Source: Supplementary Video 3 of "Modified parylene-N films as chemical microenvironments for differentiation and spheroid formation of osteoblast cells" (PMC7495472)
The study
The authors culture human osteoblast-like MG-63 cells on surfaces that differ in chemistry and water contact angle (parylene N film, UV-treated parylene N film, a conventional cell culture plate and plain polystyrene) and ask how the surface affects the cells' attachment, arrangement, gene expression and growth.

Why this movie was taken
It is one of three live recordings, each on a different surface. From the file order and the text, this one should be MG-63 cells on polystyrene without parylene N coating; the file's own caption does not name the surface. Single panel, greyscale transmitted light, no fluorescent marker. Cells were seeded, incubated for 24 h, then filmed for 18 h on an Etaluma LS620 microscope. The file has 36 frames; the frame interval is not stated (about 30 min if evenly spread over the 18 h). No clock or scale bar is visible in the first and last frames.

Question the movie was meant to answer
How are MG-63 cells arranged on this surface, and does their shape, attachment or arrangement change over the recording?

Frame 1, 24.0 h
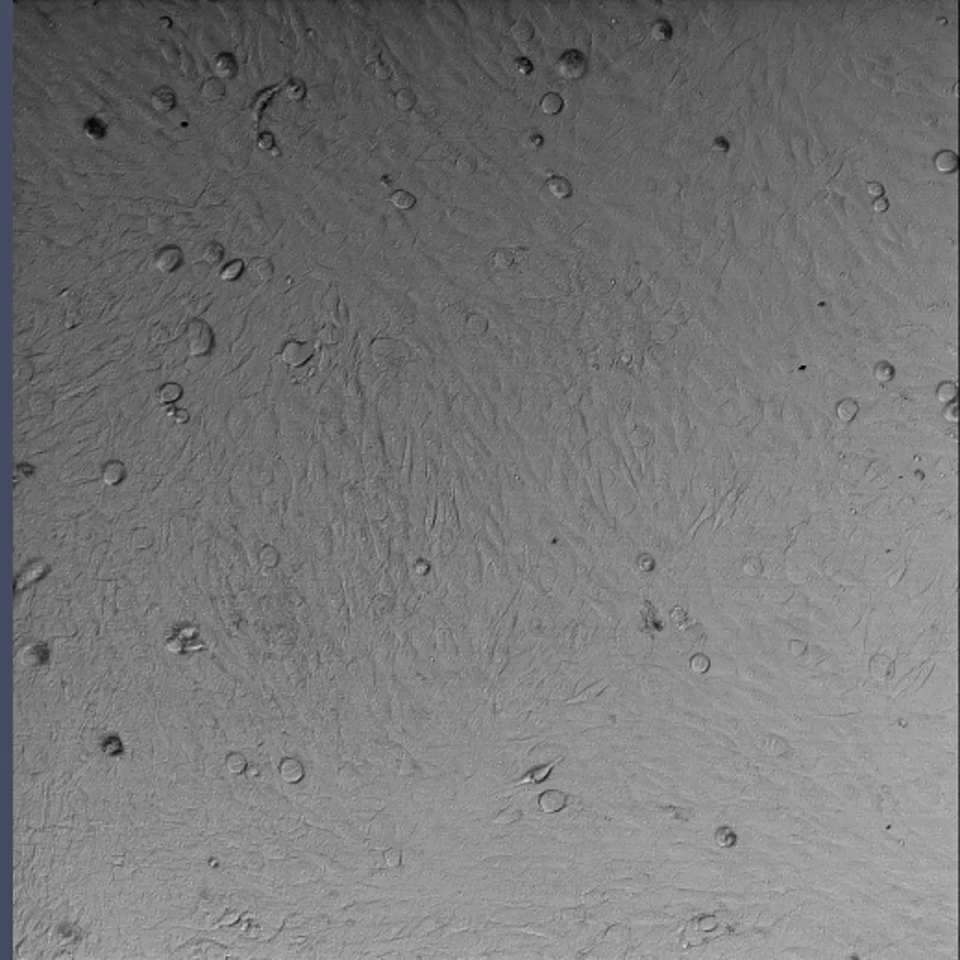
MG-63 cells, a human osteosarcoma line with osteoblast-like behaviour, hold on to a dish through integrins that grip proteins adsorbed from serum, such as fibronectin and vitronectin. Integrin clusters anchor actin stress fibres, which let each cell flatten, pull and crawl. Surface chemistry and wettability act largely by setting how much of this protein layer binds and in what conformation; untreated, hydrophobic polystyrene usually supports it poorly. The recording asks whether the cells keep their grip, shape and order over 18 h.

A day after seeding, most cells have already attached and spread into a nearly continuous sheet, so thin that only faint relief marks their edges. Neighbouring spindle-shaped cells lie parallel in streams that change direction across the field, as crowded elongated cells do when they align by contact. That is firmer attachment than I would expect on bare polystyrene, and the surface assignment is itself inferred.

Scattered rounded cells stand out against the sheet. Smooth, clear ones could be in mitosis or weakly attached, and a touching pair may be recent daughters; dark, granular ones are probably dying or dead. One still frame cannot separate these: dividing cells should respread within hours, whereas detached or dead ones should not.

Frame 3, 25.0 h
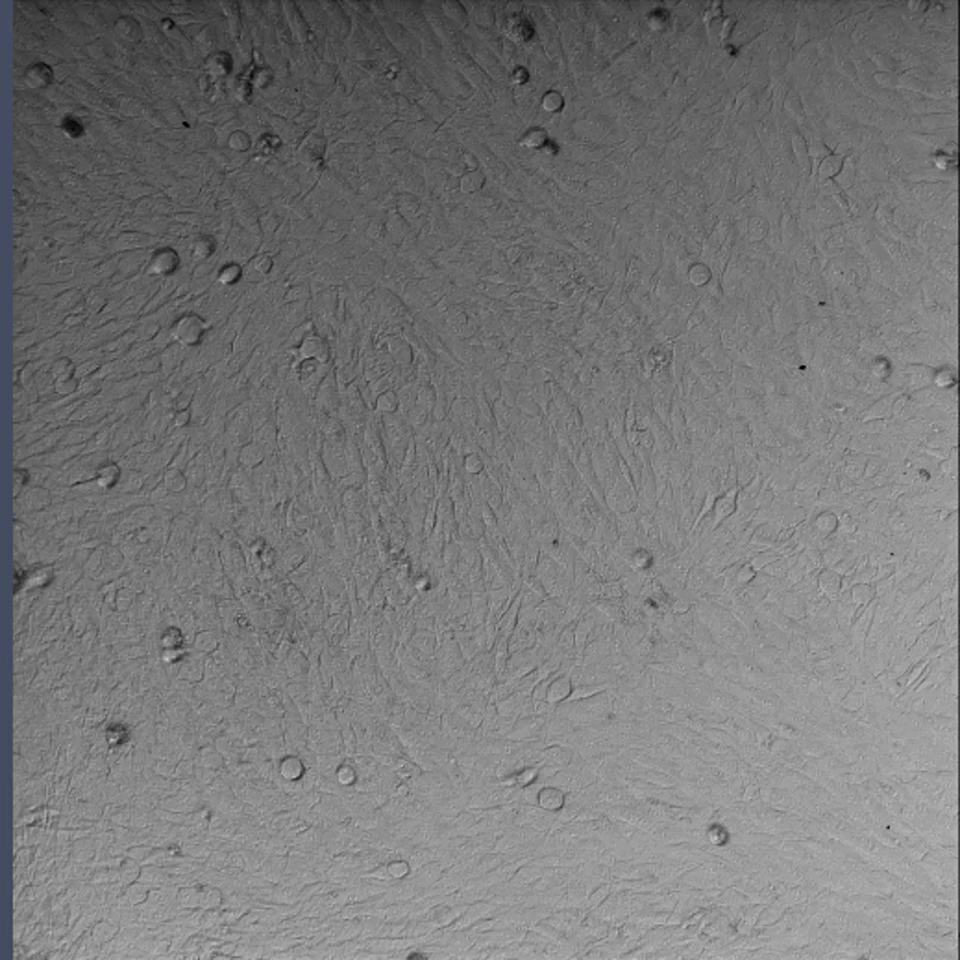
The sheet is still proliferating, and several of the rounded cells were in mitosis. In the lower half, single smooth spheres are replaced half an hour later, at the same spots, by touching pairs of smaller cells, which by 25 h have mostly merged back into the sheet. The touching pair noted at 24 h has also gone, which supports the reading of recent daughters. In mitosis, cells generally loosen most focal adhesions and stiffen their actomyosin cortex to round up, then rebuild adhesions after cytokinesis; such quick flattening suggests the surface is adhesive enough for that. New spheres appear elsewhere, so cells seem to be entering this cycle asynchronously.

Other rounded cells behave differently. A group near the left edge stays round throughout, so mitosis is less certain there; a neighbour becomes lobed and ragged, either blebbing or trying to spread. Dark, granular cells persist and some drift, consistent with loose, dying cells. The aligned streams keep their directions.

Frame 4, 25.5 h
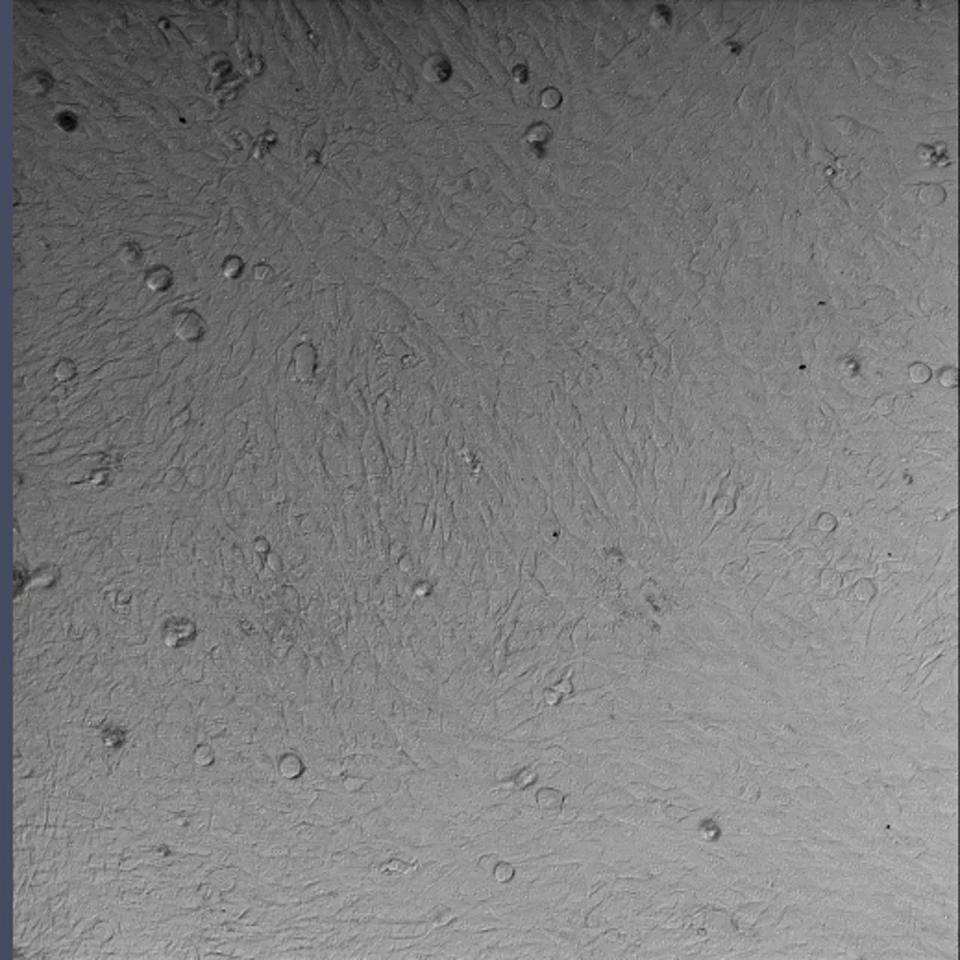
The sheet keeps turning over cell by cell, with rounding and respreading going on side by side while the streams hold their alignment. Right of centre, a spindle-shaped cell draws its body into a sphere but keeps slender processes at its former ends. This looks like early mitotic rounding, in which adherent cells typically leave retraction fibres on the substrate that can guide the division axis and later respreading. New smooth spheres appear near the right edge and in the lower half.

Other cells leave the round state: one sphere in the upper right is replaced by faint, flattened outlines, probably respread cells, though detachment is possible because no daughter pair was caught. Several rounded cells become lobed or ragged, including one in the upper right that had held on by processes. Cortical blebbing can accompany cytokinesis as well as apoptosis, so respreading must decide. Some dark cells drift again, consistent with weak attachment.

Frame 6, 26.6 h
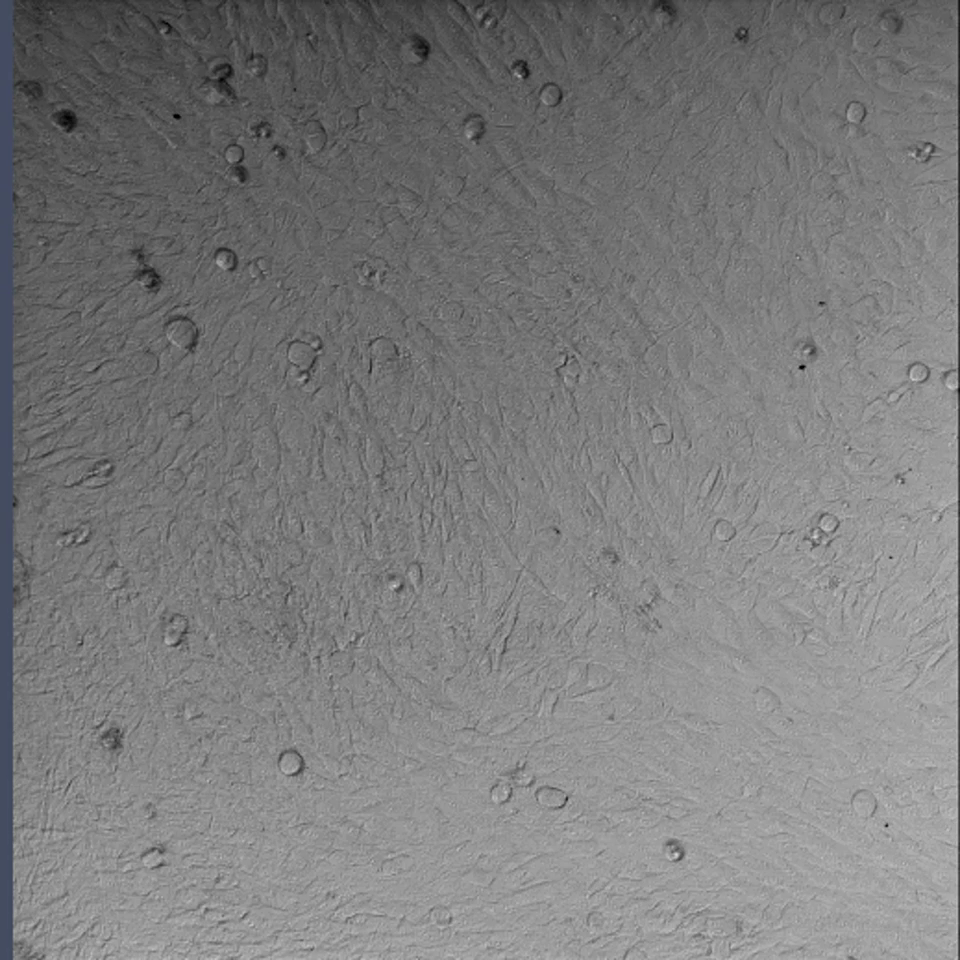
The sheet is still dividing without losing its order, and one division can now be followed through. Near the bottom, a smooth sphere gives way to a small touching pair by 26.1 h, and by 26.6 h the pair has blended into the sheet. The spindle-shaped cell right of centre has completed its rounding into a smooth sphere with its processes no longer obvious, supporting mitotic entry. In the upper left-centre, another cell rounds by 26.1 h and is lobed half an hour later, perhaps in cytokinesis.

The two spheres near the right edge have not divided or respread, so slow mitosis and weak attachment both remain possible. A left-centre cell keeps blebbing around one undivided body, favouring injury or apoptosis over cytokinesis. In the long-rounded group at left, one cell turns dark and granular, probably dying. Several dark or granular cells shift the same way over stationary streams, suggesting passive drift in the medium rather than crawling.

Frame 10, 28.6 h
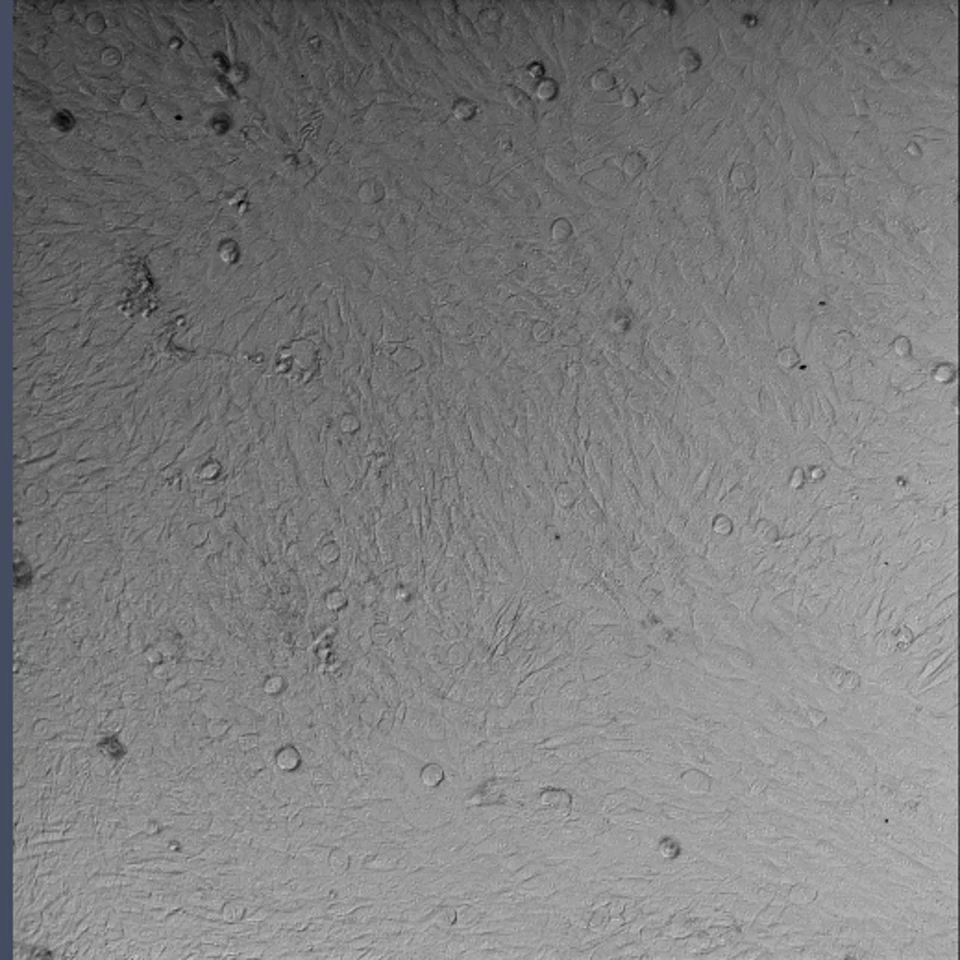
Cell death now shows its mechanics beside continuing division. In the long-rounded group at left, one large smooth cell breaks into a cluster of blebs within half an hour, by 27.1 h. It then extends a beaded process, which lengthens toward the blebbing left-centre cell while its body shrinks to fragments beside a granular neighbour. This fits apoptosis: caspase-activated ROCK1 generally drives actomyosin blebbing (PMC8087448), and dying monocytes pull out beaded strings that shed apoptotic bodies (PMC4490561). Without a death marker this is inferred, and live neighbours may be dragging the remains. The left-centre cell still blebs without dividing, strengthening the case for injury or death.

At right, blebbing has another outcome. Two smooth spheres, one round since at least 25.5 h near the edge, turn ragged at 27.6 h and are each two elongated bodies by 28.1 h, probably daughters respreading. A third sphere at 27.6 h becomes a touching pair by 28.1 h, which parts slightly by 28.6 h. A lower-left sphere has stayed round since 24.0 h, more than four and a half hours, where mitosis in HeLa cells takes about one (PMC3180452). The streams hold their alignment.

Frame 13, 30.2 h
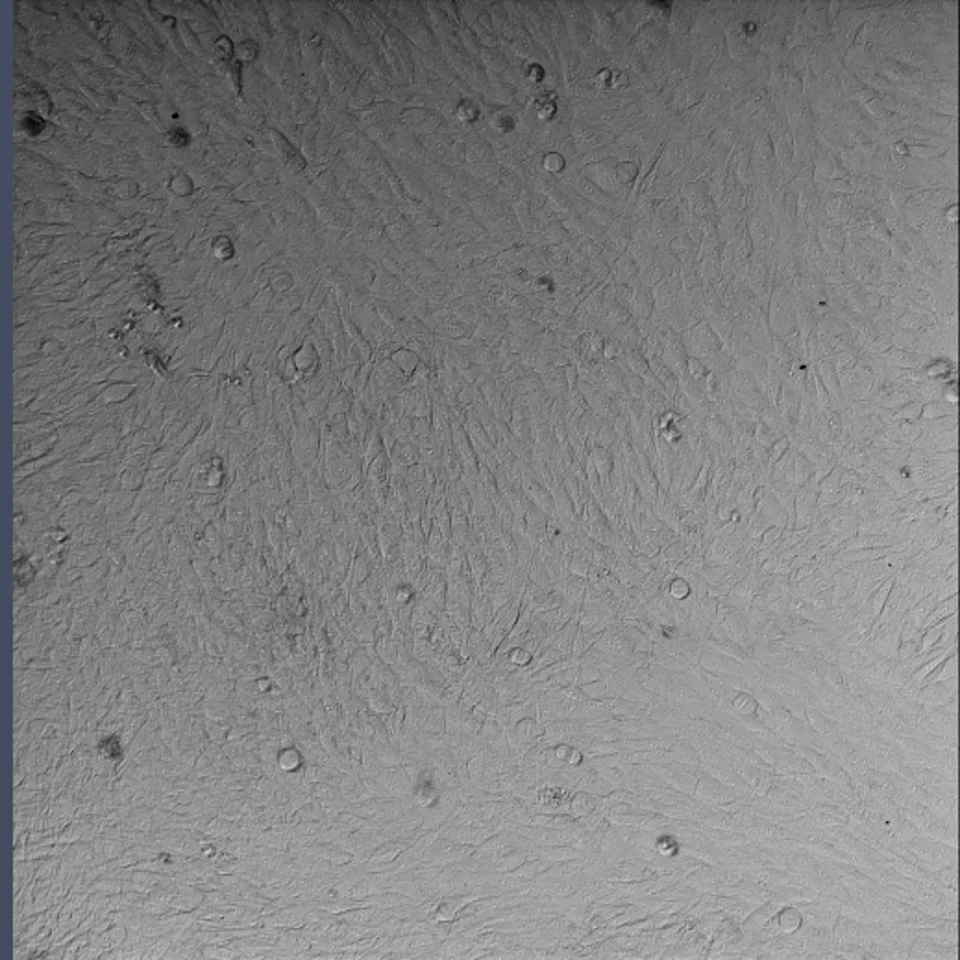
Death moves from blebbing to fragmentation, and it is taking cells that stayed round, while the sheet around them keeps dividing. In the left-hand group, the collapsed cell's dense cluster loosens stepwise into a loose ring of separate small bodies by 30.2 h, as expected of late apoptosis, probably spread apart by moving neighbours. Its beaded strand remains but no longer lengthens, suggesting a passive remnant. Near the top centre, a sphere that had been round since 24.0 h breaks up by 29.7 h into a granular cluster of blebs, and the remaining right-edge sphere turns dark and ragged. In the lower half, an oval cell also rounded since 24.0 h had turned granular by 29.1 h. Failed attachment or mitotic arrest could precede such deaths.

The left-centre cell has lost most of its blebs, leaving a clear round body, which weakens my earlier case for its death: recovery, terminal swelling or loss of adhering debris are all possible. Just below it, a sphere still round at 29.1 h becomes a pair by 29.7 h and is lost in the sheet by 30.2 h, a probable division with rapid respreading. In the lower half, another sphere becomes a pair in the last half hour. The lower-left sphere is still round. Dark cells drift leftward over streams that keep their alignment.

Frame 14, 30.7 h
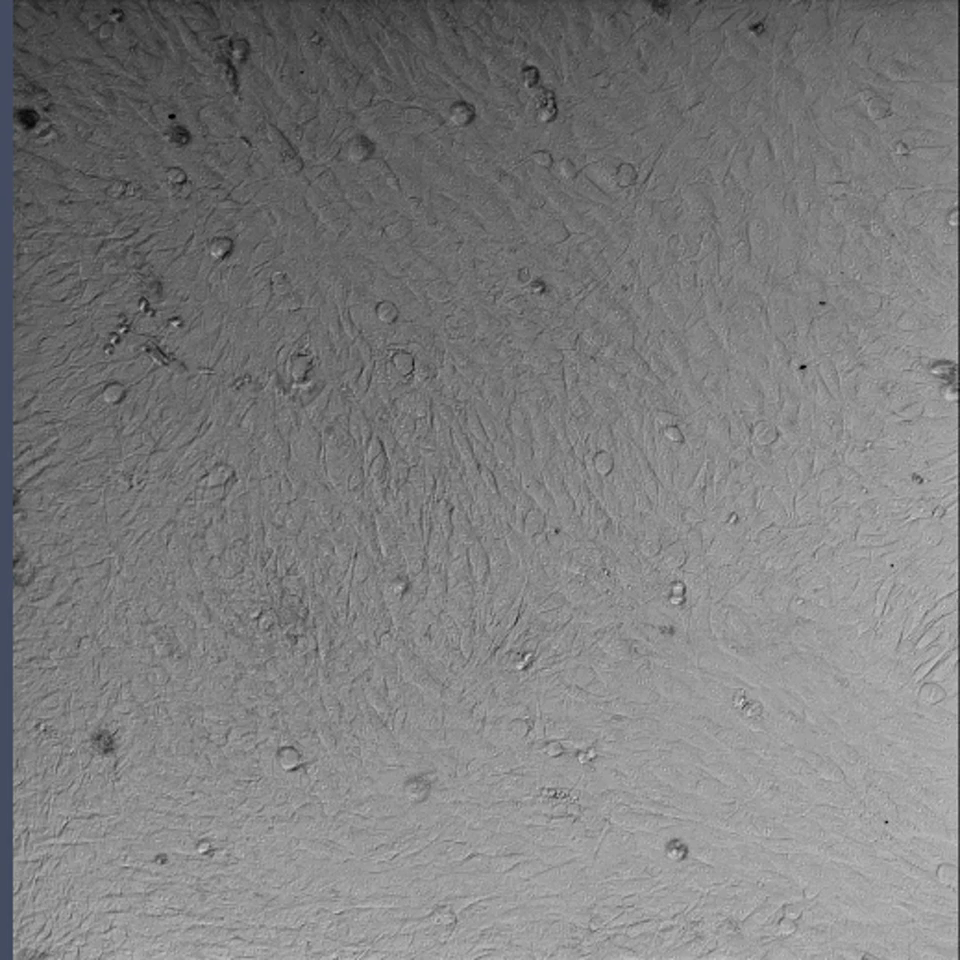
The sheet puts several cells through division at once, each stage taking about one frame. Right of centre, a smooth sphere becomes a tight pair. In the upper centre, another is replaced by two paler, separated bodies, probably daughters already flattening. The pair near the bottom parts, its daughters turning ragged, as cells do when they rebuild adhesions. Below the left-hand remains, a flat, lens-shaped cell rounds up in place, apparently keeping a thin process along its neighbours, consistent with mitotic entry; new spheres also appear right of centre and near the right edge.

The lobed cell left of centre flattens into a faint outline, so its lobes probably reflected respreading rather than death. The clear left-centre cell instead becomes wrinkled and irregular, which makes recovery less likely. The apoptotic fragments only shift among themselves. The lower-left sphere remains undivided, with a short dark edge that may be a new foothold. Stream alignment is unchanged.

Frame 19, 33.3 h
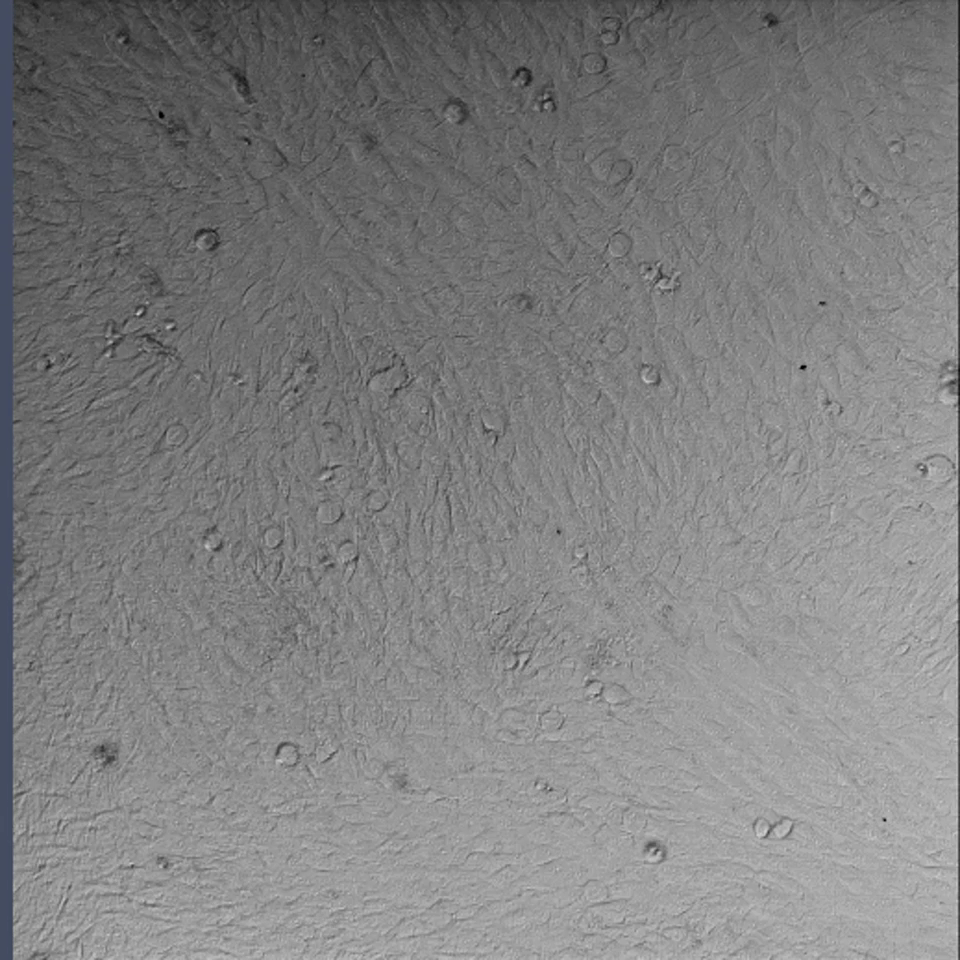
The sheet keeps dividing, and cell rounding can end cleanly or in violent blebbing. In the lower right, a smooth sphere at 32.7 h becomes a matched touching pair by 33.3 h, a likely division; the earlier pair right of centre separates and has largely respread by 31.7 h. New spheres gather left of centre, though one has stayed pale and round for about two hours.

Just below centre, a large sphere at 31.7 h turns lobed within a granular spray by 32.2 h, then becomes unequal round bodies. Vigorous cortical contraction probably drives this, but abnormal cytokinesis and apoptosis both fit. A sphere left of centre blebs at 31.7 h and flattens by 32.2 h, so blebbing alone does not mean death; one in the upper right now blebs similarly.

The wrinkled left-centre cell shrinks to granular remnants, supporting its death. The lower-left sphere remains undivided, and the streams keep their alignment.

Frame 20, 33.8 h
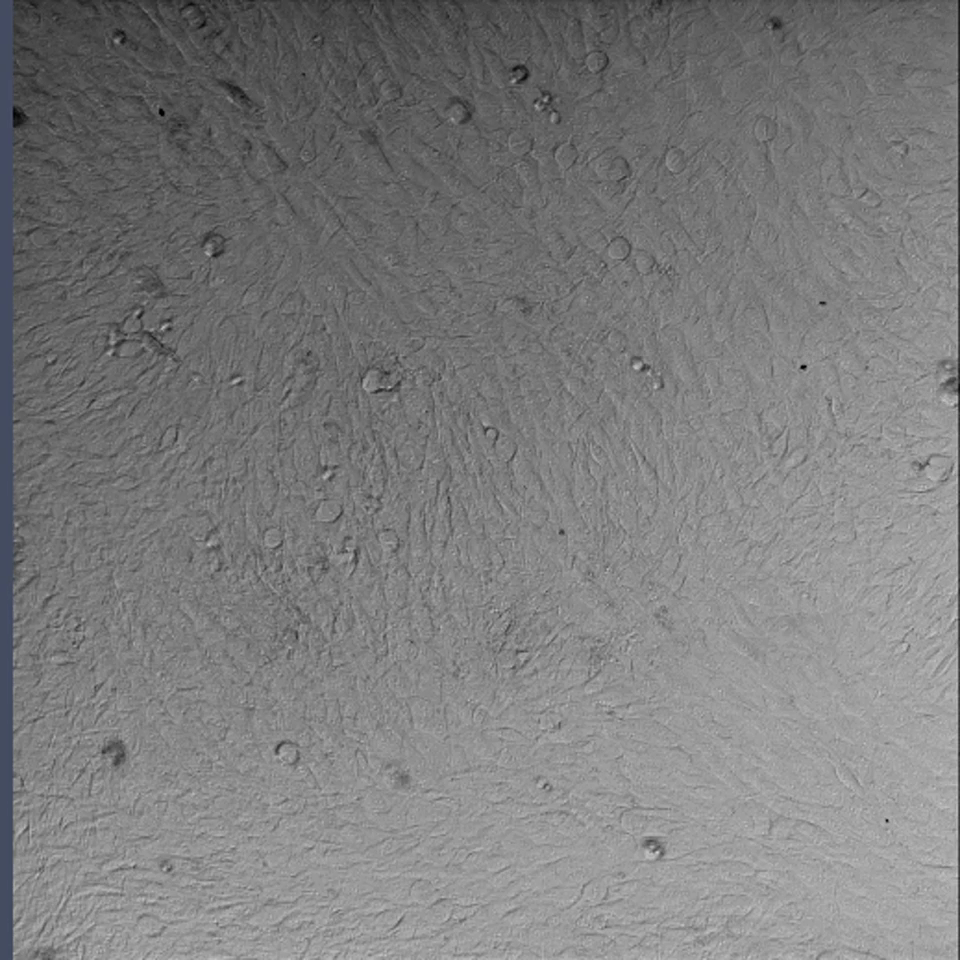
Several cells complete the round phase and regain their hold during this half hour, while others enter it. The matched pair in the lower right has blended back into the sheet, supporting division. The unequal round bodies just below centre are also no longer distinct; they probably flattened, which favours irregular cytokinesis over apoptosis, though detachment is possible. The upper-right blebbing cell is replaced by a smooth, pale body beside a granular spray, so it may have partly recovered. New pale spheres appear in the upper centre and upper right, probably entering mitosis.

Right of centre, one sphere gives way to two small, separated bodies, either daughters or fragments. A sphere below the left-hand remains narrows to a lens shape, consistent with respreading, with no daughter seen. Among the apoptotic fragments, pale rounded outlines now show, perhaps live neighbours rounding or pushing in. Left of centre, one sphere turns ragged and granular, and a flatter cell contracts. The lower-left sphere and the streams are unchanged.

